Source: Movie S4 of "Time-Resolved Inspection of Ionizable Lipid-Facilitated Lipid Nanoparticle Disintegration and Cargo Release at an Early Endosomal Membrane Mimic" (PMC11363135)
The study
The authors tether single LNPs (about 140 nm; ionizable lipid DLin-MC3-DMA, cholesterol, DSPC, PEG-lipid) to a flat, negatively charged supported lipid bilayer (POPC with 6 mol % POPS) on nanoporous silica. A NeutrAvidin-biotin link holds them. Flow exchange of the buffer changes the pH, imitating endosome acidification. No cells are present.

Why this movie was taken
To detect and track weak mRNA signals. Red is Cy5-labelled eGFP mRNA (20% of the mRNA cargo), filmed by high-intensity epi-fluorescence at 2 frames per second. The paper describes recordings at pH 7.5 after LNP binding, then at 6.6, 6.0 and 5.6, then back at 7.5; after each pH reduction, imaging began 5 min later to limit bleaching. The pH and a clock are printed; the clock probably restarts at each pH (inferred: first and last frames both read pH 7.5, at 0.0 and 4.5 s). Fields of view may differ between segments. Scale bar 10 µm.

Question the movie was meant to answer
How do the brightness, number and lateral mobility of the Cy5-mRNA spots at the membrane compare between pH conditions?

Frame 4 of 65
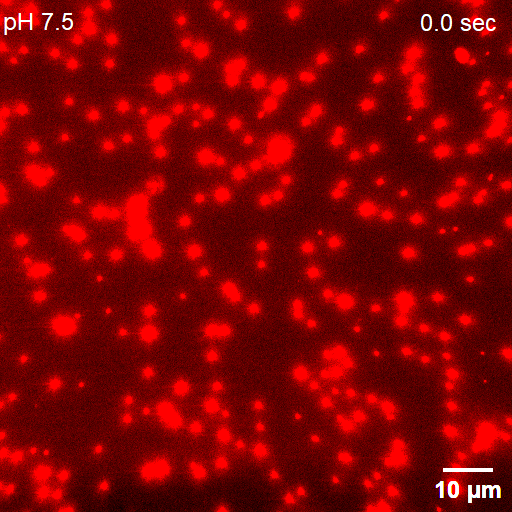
Each lipid nanoparticle packs Cy5-labelled mRNA with the ionizable lipid DLin-MC3-DMA, and NeutrAvidin-biotin links hold it on a fluid, POPS-containing bilayer that stands in for the early endosomal membrane. At pH 7.5 most of the MC3 should be uncharged (its apparent pKa in LNPs is about 6.4 in other work), so the particle has little electrostatic pull toward the anionic bilayer. Acidification should protonate MC3, draw it to POPS and favour lipid mixing or fusion. The mRNA could then escape into solution, stay in a remnant, or remain at the membrane bound to cationic lipid. The coming pH steps test which of these happens.

Here the system is in its loaded starting state. Well over a hundred discrete Cy5 spots cover the bilayer, as expected if the cargo is still concentrated in bound particles, although Cy5 alone cannot prove that each particle is intact. Broad, merged patches probably mark neighbouring or clustered LNPs, and a few small, dim spots probably carry less labelled mRNA. All the particles are below optical resolution and many spots are saturated, so spot width reflects brightness rather than particle size, and differences among the brightest are hidden. One frame cannot show mobility.

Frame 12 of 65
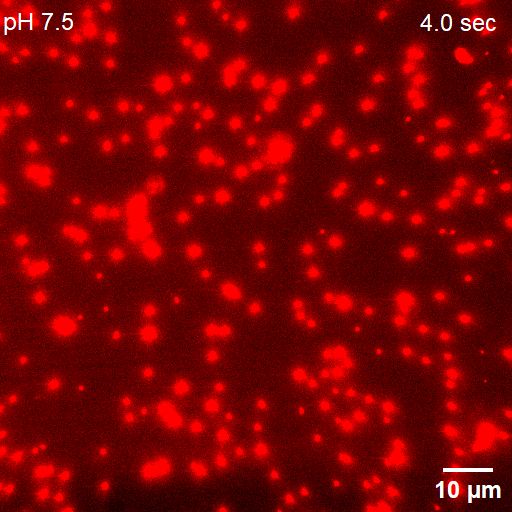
The tethered LNPs are diffusing in the plane of the membrane while keeping their mRNA, which gives the neutral-pH baseline. Over 4 s the Cy5 spots shift by about 0.25 µm at the median, and a few by 1 µm or more. Neighbours move in different directions, so this is not stage drift or flow. The NeutrAvidin-biotin links are probably carried by fluid lipids. Free lipids in a similar supported bilayer diffuse at about 3.4 µm²/s (PMC9798854), whereas the median particle here manages only about 0.004 µm²/s, so several tethers per particle probably slow the LNPs.

Mobility is uneven: the large clusters and some isolated spots, including a few dim ones, barely move, perhaps because they have more tethers or are stuck at bilayer defects.

Spot number stays steady at a little over two hundred, and no particle empties abruptly. Cy5 nevertheless dims slightly across the field: the saturated area shrinks by about 16%, and several merged spots resolve into neighbours. Such shared, gradual fading at neutral pH fits bleaching under intense light better than mRNA loss, although saturation would hide small losses from the brightest particles.

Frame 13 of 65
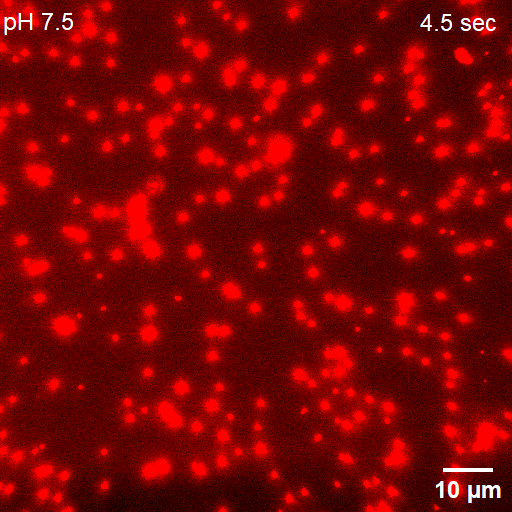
The loaded particles keep wandering in the bilayer without losing mRNA: over this half-second, no Cy5 spot clearly appears, vanishes or dims. Most spots shift by 0.2 µm or less, while a few of the smaller, dimmer ones step about 0.3–0.6 µm. For those fastest particles, this suggests diffusion of very roughly 0.1 µm²/s, although single steps are noisy. That is well below the 1 µm²/s or more usual for free lipids in supported bilayers, which fits drag from several tethers per particle.

Some of these mobile dim spots look briefly stretched, each in a different direction. They probably moved during the exposure, so the stretching is not evidence of mRNA unravelling. Other dim spots and the large clusters stay put, so low mRNA signal alone does not predict mobility; tether number or bilayer defects remain plausible reasons.

With the clock at 4.5 s, this probably closes the neutral-pH baseline.

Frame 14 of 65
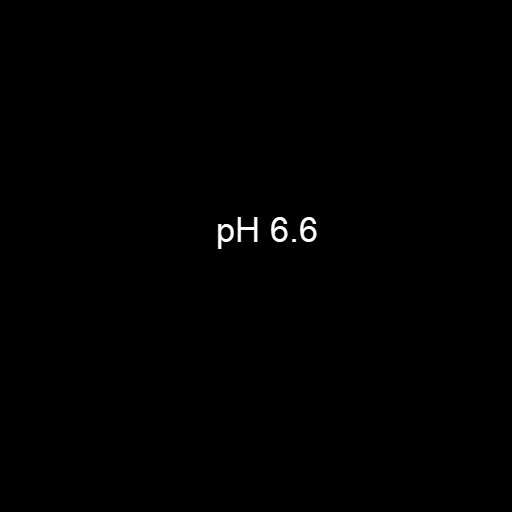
The LNPs are not visible here: this is a title card for the pH 6.6 step, so the blank field does not mean that mRNA has been lost. It confirms that the neutral-pH baseline has ended.

Between the recordings, the bound particles were moved into mildly acidic buffer. With an apparent pKa near 6.4 (other work), the protonated share of accessible MC3 should rise from under 10% at pH 7.5 to about 40%, while POPS stays negatively charged. Attraction to the bilayer should therefore grow, though perhaps not enough for widespread fusion. Tighter contact would probably slow the particles, whereas mRNA release would remove or dim Cy5 spots.

Imaging starts about 5 min after the pH drop, so any fast response will be seen only as its outcome. If the field has also changed, the populations must be compared rather than individual particles.

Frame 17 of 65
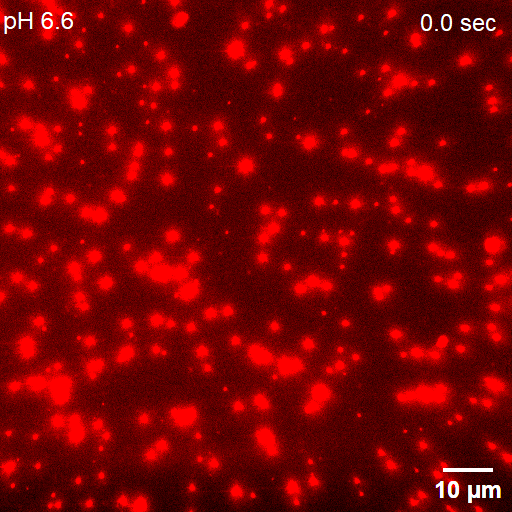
Most of the membrane-bound mRNA has survived the step to pH 6.6. About 5 min into mild acid, the bilayer still carries more than two hundred bright Cy5 spots, most of them saturated, so widespread release into solution has not happened. This fits the expected partial protonation of MC3: attraction to POPS has probably increased, but not enough to make most particles fuse and empty. Some LNPs may still have fused or lost part of their cargo, because saturation hides moderate losses and mRNA retained by cationic lipid at the membrane would still appear as a spot.

Small, dim specks lie among the bright spots. About twenty well-separated faint ones are present, against only about two in the neutral field. They could be the first remnants of partly emptied particles. This is a different patch of bilayer, however, so lightly loaded LNPs remain possible. The faint haze between spots is probably out-of-focus light, and is not good evidence for free mRNA.

The clock has restarted at 0.0 s, as suspected. Whether the particles are now held more tightly needs later frames.

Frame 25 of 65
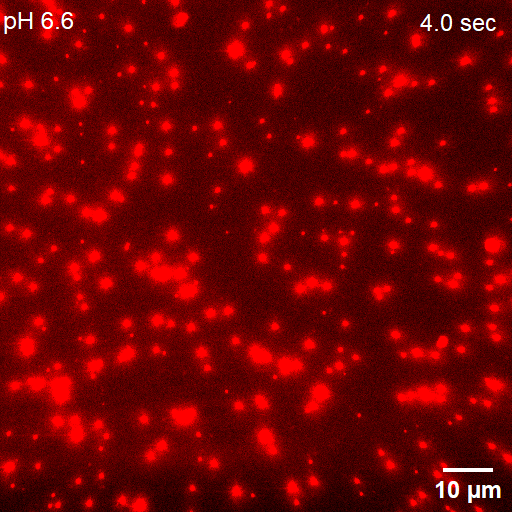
The mRNA-carrying particles now look more firmly held than at neutral pH. Over 4 s at pH 6.6, the bright Cy5 spots shift by only about 0.06 µm at the median, against 0.25 µm at pH 7.5, and none moves as far as 1 µm. Partly protonated MC3 is probably drawing the LNPs onto anionic POPS, adding contacts that increase drag. In a later study of similar tethered LNPs, mobility fell only moderately by pH 6.5 and sharply at 6.0 (PMC12673520), so more tethers formed during the wait, or a less mobile field, could also contribute.

The faintest specks behave differently. Most small, clearly visible spots hold their places, but several of the twenty or so near-background specks shift, fade or turn up nearby, as weakly held mRNA remnants might; bleaching and blinking explain some of this.

No bright spot vanishes or bursts. Many spots shrink slightly and gradually across the field, about as much as at neutral pH, and several merged ones separate with little movement. That fits Cy5 bleaching under intense illumination better than fusion, which should strike individual particles at different times, though slow leakage cannot be excluded.

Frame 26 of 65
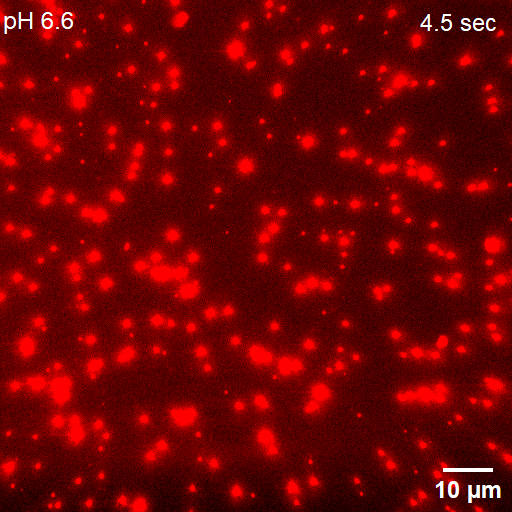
The mRNA-carrying particles stay almost fixed on the mildly acidic bilayer. In this half-second nearly every bright Cy5 spot, and most dim ones, shift by about 0.2 µm or less, close to what can be read by eye. Over the same interval at pH 7.5, a few spots stepped 0.3–0.6 µm. This matched comparison supports the earlier reading of tighter holding. Extra contacts between protonated MC3 and POPS probably add the drag, although more tethers or a different field could still explain it.

No bright particle vanishes, bursts or spreads. Of the roughly ten faintest specks left, most hold their places and a couple fade or appear, too few to show mRNA drifting along the membrane over a single step. At this pH the LNPs seem to bind more firmly with little sign of unloading during the recording, while anything that happened in the preceding wait is unseen. This probably ends the pH 6.6 recording; at pH 6.0, below MC3's apparent pKa, most accessible MC3 should be charged.

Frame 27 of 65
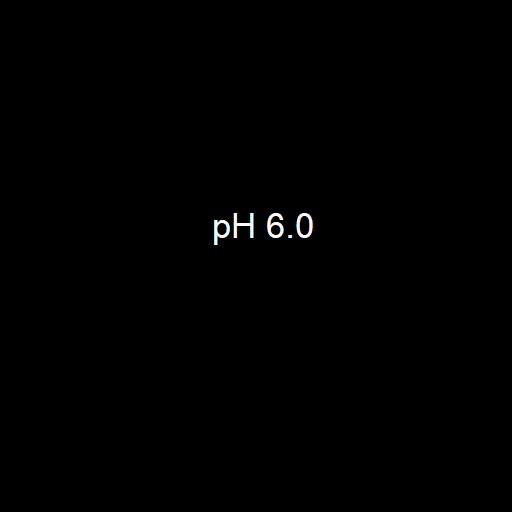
The LNPs are out of view behind the title card for the pH 6.0 step, so this blank interval says nothing about mRNA loss. It confirms that the pH 6.6 recording ended with the particles still loaded and nearly immobile.

Between recordings, the buffer crosses MC3's apparent pKa (about 6.4 in other work). By simple titration, the charged share of accessible MC3 should rise from about 40% to 70%, while most POPS stays anionic. Pairing between the two lipids can favour non-bilayer structures and fusion, so this step is a stronger test of unloading than the last.

If particles fuse and release mRNA into solution, bright Cy5 spots should become fewer or dimmer. If mRNA instead stays with MC3 that has mixed into the bilayer, dim and perhaps more mobile spots should appear. Firmer binding alone would leave bright, fixed spots. The 5 min wait will again hide the events themselves, and earlier bleaching could mimic some dimming if the same field is imaged.

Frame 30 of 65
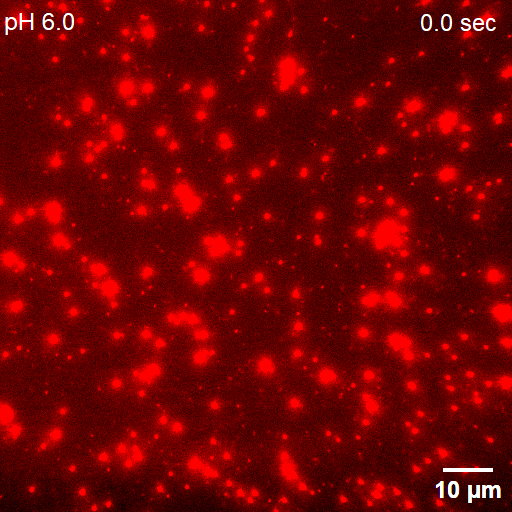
Some mRNA is now probably sitting on the bilayer outside heavily loaded particles, while most of the visible cargo remains concentrated. About 5 min into pH 6.0, close to two hundred bright Cy5 spots and saturated clusters persist. Between them lie well over a hundred well-separated faint specks, some barely above background and a few blurred or drawn out, against about twenty at pH 6.6 and almost none at neutral pH.

These specks match the weak signals expected if charged MC3 mixes with POPS lipids and fusing particles leave a little mRNA bound at the membrane. In a later study of similar LNPs, fusion began between pH 6.5 and 6.0, typically about half a minute after the first event, and cut the Cy5 signal within about 0.1 s (PMC12673520). The 5 min wait would hide such events. Lightly loaded LNPs could look similar, but they do not readily explain so large a rise, unless this patch of bilayer is unusual.

Saturation still hides partial loss from the bright particles, and one frame cannot show mobility. The next frames should show whether the specks diffuse while the bright spots stay fixed, which would favour release onto the membrane.

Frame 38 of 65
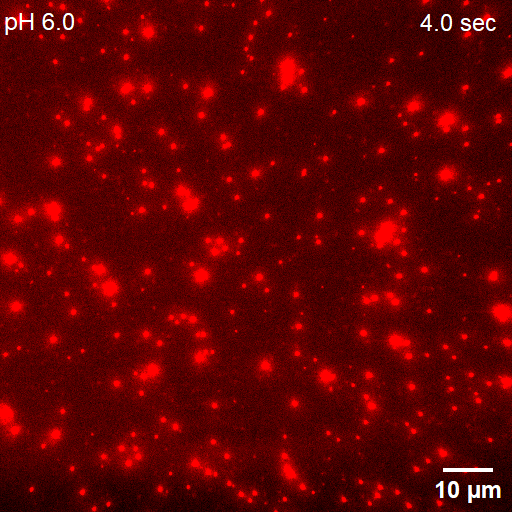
The membrane now carries two mRNA populations: cargo held in nearly fixed particles, and very faint mRNA that moves much faster. Over 4 s at pH 6.0, most bright Cy5 spots stay within about 0.2 µm, and so do several dim ones. Many of the faintest specks do not. Of those that can be followed for 2 s or more, over half keep stepping about 0.25 µm or more each half-second, roughly 0.15 µm²/s, while the bright particles barely move. Specks reappear close to their previous positions far more often than chance allows, so much of this is real motion rather than blinking.

This supports the earlier guess that some mRNA has left heavily loaded LNPs. Charged MC3 mixed into the bilayer probably holds these remnants, which lack the drag of a multiply anchored particle. Their number falls by about half during the recording, probably mainly through bleaching, though some may detach.

No particle is seen releasing its cargo. The glow around bright particles nevertheless fades by about a third, roughly three times as much as at pH 7.5 or 6.6, and saturated clusters separate into stationary neighbours. Bleaching of loosened mRNA, stronger illumination or slow leakage could each explain the faster loss.

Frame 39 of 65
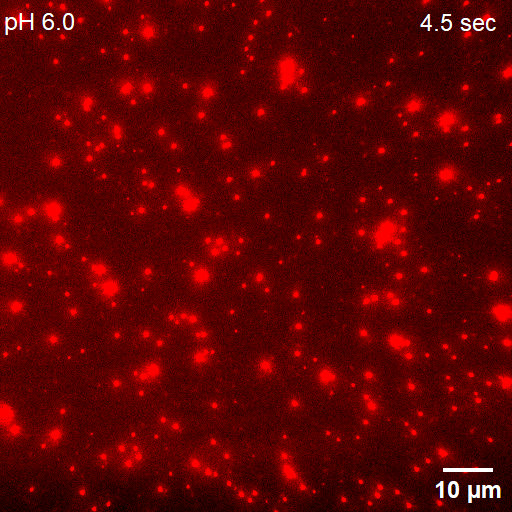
The heavily loaded LNPs stay locked to the bilayer while most of the faintest mRNA signals move or turn over. Over this half-second nearly all bright Cy5 spots shift by no more than about 0.1–0.2 µm. Of some 65 isolated faint specks, fewer than a third hold within 0.2 µm; about 40% lie 0.2–1.2 µm from their earlier place, and the rest have no counterpart nearby. One dim spot at the edge of a bright cluster fades, looks drawn out and lies about 0.7 µm away. These are probably small mRNA remnants carried by fluid lipid. Blinking, bleaching or brief contact from solution could account for some of those that appear or disappear, and position error at such low signal inflates the smallest shifts.

The faint specks that do keep their positions may be held by tethers or MC3–POPS contacts.

No bright particle visibly empties. This probably closes the pH 6.0 recording, which suggests firm binding of loaded particles alongside a modest pool of mRNA spread on the membrane; pH 5.6 should charge most of the remaining accessible MC3.

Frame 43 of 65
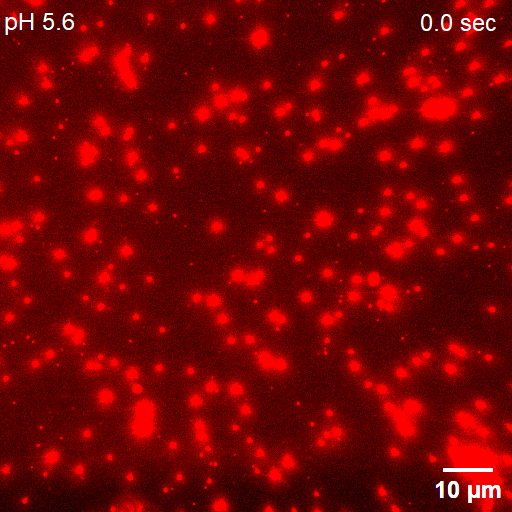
Much mRNA is still concentrated at the membrane about 5 min into pH 5.6, although simple titration would now charge roughly 85% of accessible MC3 (apparent pKa near 6.4). About two hundred bright Cy5 spots and several saturated clusters remain, so the bound cargo has not all dispersed. Some could be partly emptied LNPs or mRNA held by charged MC3 after fusion, because a bright spot does not prove an intact particle.

These spots look brighter and broader than at the end of pH 6.0, but their arrangement does not match, so this is another patch of bilayer. It has not been bleached by the last recording, which probably explains much of the difference. Cy5 dequenching as mRNA unpacks could add signal, but cannot be tested here.

Faint specks persist, some beside bright spots, consistent with mRNA remnants or lightly loaded LNPs. About 45 well-separated ones are present, well under half the number at the start of pH 6.0. This step therefore brings no surge of mRNA onto the membrane; more of the exposed mRNA may have left for solution, or this patch may simply hold less.

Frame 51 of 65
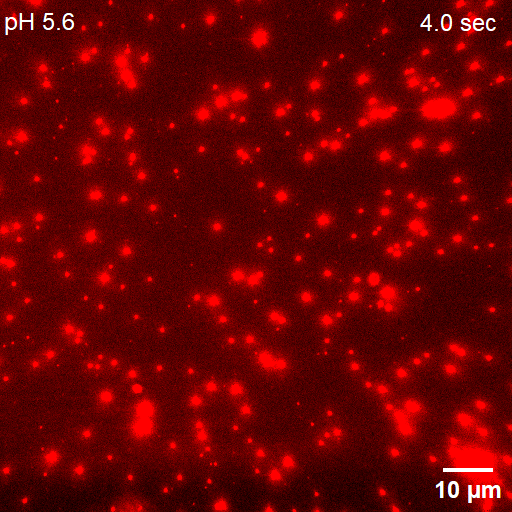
The mRNA-carrying particles are locked to the strongly acidified bilayer, and most of the weak mRNA signals now look fixed too. Over 4 s at pH 5.6, bright Cy5 spots mostly stay within about 0.2 µm, and nearly all weak spots that remain visible hold their places. Only one of the 28 faintest specks that could be followed wandered like those at pH 6.0. Many of the others fade away in place, as bleaching would make them, rather than moving off. Further acidification therefore brings no growth in a mobile mRNA pool and nearly abolishes it in this field. If the specks are remnants left by fusion, charged MC3 paired with POPS, or mRNA bound to MC3, probably pins them; lightly loaded, tethered LNPs would look the same.

No particle bursts, spreads or empties abruptly. Cy5 instead dims gradually across the field, so clusters resolve into stationary neighbours and some specks emerge from the glare of brighter spots, rather than being newly released. Bleaching remains the simplest cause. The dimming looks uneven, but saturation masks loss from the brightest spots, so slow leakage from some particles cannot be excluded. Any faster unloading would have occurred during the unseen 5 min.

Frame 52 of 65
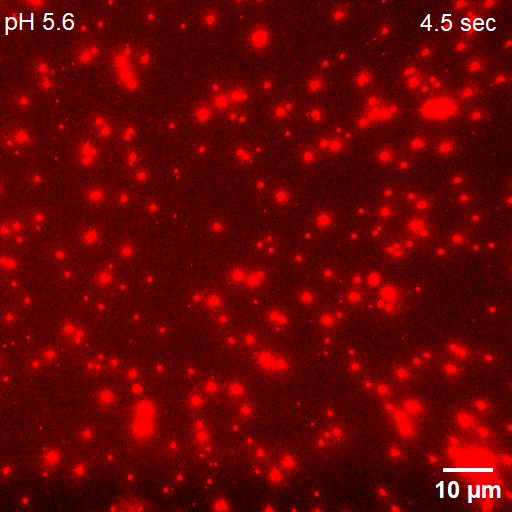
The mRNA stays pinned to the acidified bilayer, in heavily loaded particles and weak signals alike. Over this half-second, bright Cy5 spots shift by no more than about 0.1–0.2 µm, and most isolated faint specks can be matched one to one. One dim shoulder beside a brighter spot disappears and a few specks near background come and go. These could be small mobile mRNA remnants, but blinking, bleaching or noise explains them equally well.

No particle bursts or empties, and any dimming is too slight to judge over one step. If this closes the pH 5.6 recording, the return to pH 7.5 becomes a reversibility test. MC3 should lose most of its charge, so particles held only by MC3–POPS attraction should regain mobility. Those that have fused, or gained extra tethers, would probably stay fixed, while mRNA held only by charged MC3 could detach.

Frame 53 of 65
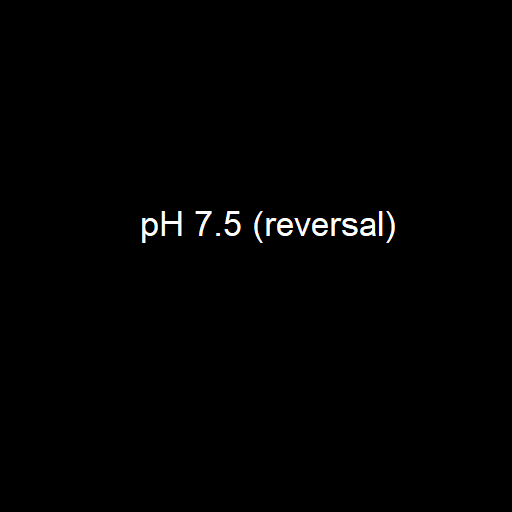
The LNPs are hidden by the title card for the return to pH 7.5, so the blank field does not mean mRNA loss. It confirms that the pH 5.6 recording ended with most visible cargo still concentrated and fixed at the membrane.

The buffer change should strip charge from accessible MC3, from roughly 85% to under 10% by simple titration, while POPS and the mRNA backbone stay negative. The charge bridge holding any exposed mRNA to the bilayer should therefore weaken, whereas mRNA enclosed in tethered particles should stay. Selective loss of the faint specks would favour exposed, MC3-bound mRNA; their persistence would fit lightly loaded LNPs or trapped remnants. Lipid mixing, unlike charge, would not simply reverse.

The stated 5 min wait applies to pH reductions, so the delay here is unknown, and a different field would again limit the comparison to populations.

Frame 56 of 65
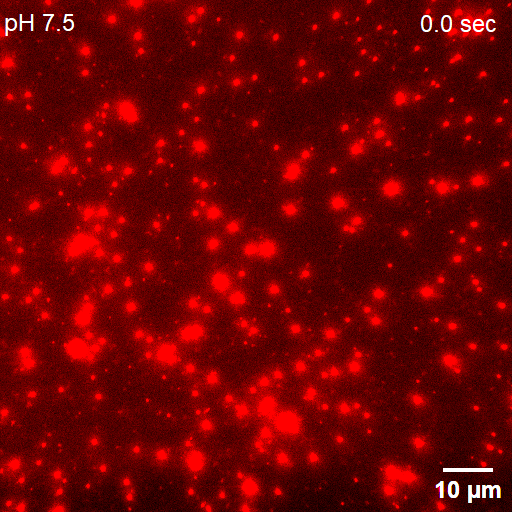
Neutralizing the buffer has not stripped the mRNA from the membrane: close to two hundred bright Cy5 spots and several saturated clusters remain, although accessible MC3 should have lost nearly all its charge. Most of this cargo therefore probably does not depend on a continuing charge bridge between MC3 and POPS. NeutrAvidin-biotin tethers, enclosure within particles, or lipid mixing that cannot simply reverse could each keep it there. A bright spot still cannot distinguish an intact LNP from a partly emptied one.

Tiny, faint specks are also abundant between and beside the bright spots. About a hundred well-separated ones are present, more than twice as many as at the start of pH 5.6 and nearly as many as at pH 6.0, while the first neutral field had almost none. Neutral pH by itself therefore does not make such specks; they are probably remnants of the acid treatment that survive neutralization, though each field is a different patch of bilayer. A few look blurred or drawn out, perhaps from motion during the exposure, but a single frame cannot show that mobility has returned. The following frames test whether losing charge frees the particles, the specks, or neither.

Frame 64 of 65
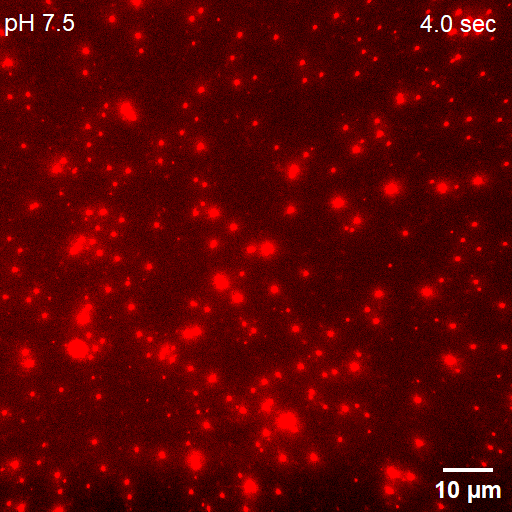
Neutralization leaves the heavily loaded particles locked to the membrane, but many of the faintest mRNA signals move freely. Over 4 s, nearly all bright Cy5 spots stay within about 0.2 µm, whereas at the first pH 7.5 a few moved 1 µm or more. Their loss of mobility is therefore not readily reversed, and charge attraction alone is unlikely to maintain it. Acid probably left a lasting connection, such as LNP lipids partly merged with the bilayer or extra NeutrAvidin-biotin tethers, though a short wait or a less mobile field could contribute.

About half of the faint specks that can be followed for 2 s or more keep wandering, at very roughly 0.2 µm²/s, as at pH 6.0 and unlike the nearly fixed ones at pH 5.6. Losing its charge may loosen MC3's grip on this mRNA without detaching it from the membrane, although field differences could also account for the contrast.

No particle abruptly empties. Cy5 dims gradually and clusters resolve into fixed neighbours, so this fading does not need acid; bleaching fits best. The glow around bright particles fades by about a third, however, roughly three times as much as in the first baseline. Different illumination, mRNA packing altered by acid, or slow leakage could explain that.

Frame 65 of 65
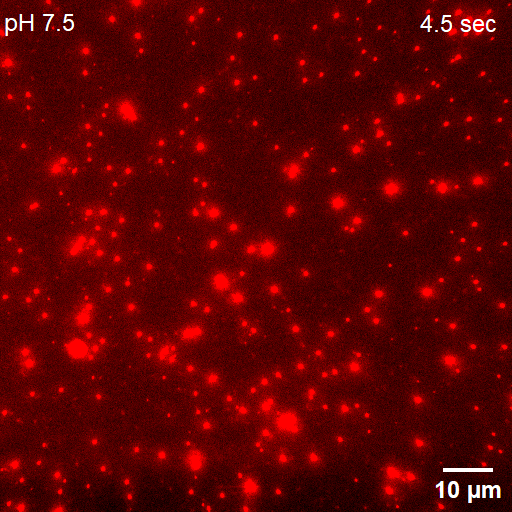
The heavily loaded particles stay fixed to the neutral bilayer, so the movie ends with no visible recovery of the mobility they lost by pH 6.6. Over this half-second, nearly all bright Cy5 spots shift by about 0.2 µm or less. The faint specks are divided: just under half keep their places, about a quarter lie 0.2–1.2 µm away, and the rest vanish while a similar number appear. One blurred, very faint signal lies about 0.7 µm from its earlier position. The moving specks are probably small mRNA remnants carried by fluid lipid; bleaching, blinking or noise could explain some of the turnover.

Across the series, acid probably triggered lasting attachment, perhaps through partial lipid merging, while most visible cargo stayed concentrated. Weak signals were most numerous and mobile at pH 6.0 and after this return to pH 7.5, and largely fixed at 5.6. That points to some mRNA released onto the membrane by about pH 6.0, pinned when MC3 is most charged and loosened again by neutralization. Bright spots stayed well above a hundred throughout, but different fields, saturation and bleaching leave the amount of mRNA lost unresolved. Any release during the unseen waits, or mRNA that left the surface, would also be missed.

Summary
Tethered LNPs carry Cy5-mRNA on a fluid, POPS-containing bilayer. Acid should protonate their MC3 lipid, drawing it toward POPS and favouring lipid mixing. At the first pH 7.5, the loaded particles diffused unevenly: about 0.25 µm over 4 s at the median, a few 1 µm or more. In the pH 6.6 recording, begun about 5 min after acidification, the median fell to about 0.06 µm, and bright particles stayed nearly fixed at 6.0, 5.6 and back at 7.5. Acid therefore probably left a lasting attachment, perhaps partial lipid merging. A second population of very faint specks was almost absent at first, sparse at 6.6, abundant and mobile at 6.0, fewer and mostly fixed at 5.6, and abundant and mobile again after reversal. These are probably mRNA remnants left on the membrane. Well over a hundred bright spots remained in every recording, and no particle was seen emptying. All five recordings dim gradually, probably mostly by bleaching.

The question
Mobility: bright particles moved at the first pH 7.5 (frames 4–13), and much less at 6.6 (17–26), 6.0 (30–39), 5.6 (43–52) and the final 7.5 (56–65). Among faint specks followed for 2 s or more, about half were mobile at 6.0 and at the final 7.5 (very roughly 0.15–0.2 µm²/s), against one of 28 at 5.6; too few could be followed at the first 7.5 and 6.6. Number: bright spots at the start of each recording were about 220, 217, 191, 204 and 197 in order, and well-separated faint specks about 2, 20, 124, 46 and 104. Each recording shows a different field, so part of these differences may be local. Brightness of the bright spots cannot be ranked because of saturation and bleaching. Release during the unseen waits, or mRNA that left the surface, would be missed.

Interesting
1. Neutralization does not restore particle mobility. Lipid merging or extra NeutrAvidin-biotin tethers could outlast MC3's charge. I am sure of the immobility, less of its cause. Track one field through the cycle with a bilayer-dye-mixing reporter, against time-matched pH 7.5 and non-ionizable-lipid controls.

2. Faint mRNA is mobile at pH 6.0, mostly fixed at 5.6 and mobile again at 7.5. Fusion by about pH 6.0 might free some mRNA onto the membrane, with strongly charged MC3 pinning it and neutralization loosening it. In related work fusion of similar LNPs begins between pH 6.5 and 6.0 (PMC12673520), and in a companion two-label movie of fused LNPs on another anionic bilayer, Cy5 spots far outnumber spots of LNP lipid dye. Motion at 6.0 and after reversal is well supported; the reversible pinning is only moderately so, because it rests on one field per pH. Use unsaturated single-molecule tracking in one field with a lipid label, and RNase to test whether the specks are exposed mRNA.

3. The glow around bright particles fades about three times more at pH 6.0, 5.6 and the final 7.5 (roughly 30–35% in 4.5 s) than at the first 7.5 and 6.6 (11–13%). If packed Cy5 is self-quenched, bleaching could be partly hidden until acid loosens the mRNA; leakage is another possibility. Confidence is low, since illumination may differ. Compare fixed-dose bleaching curves with low-light time-lapse, and collect the outflow.

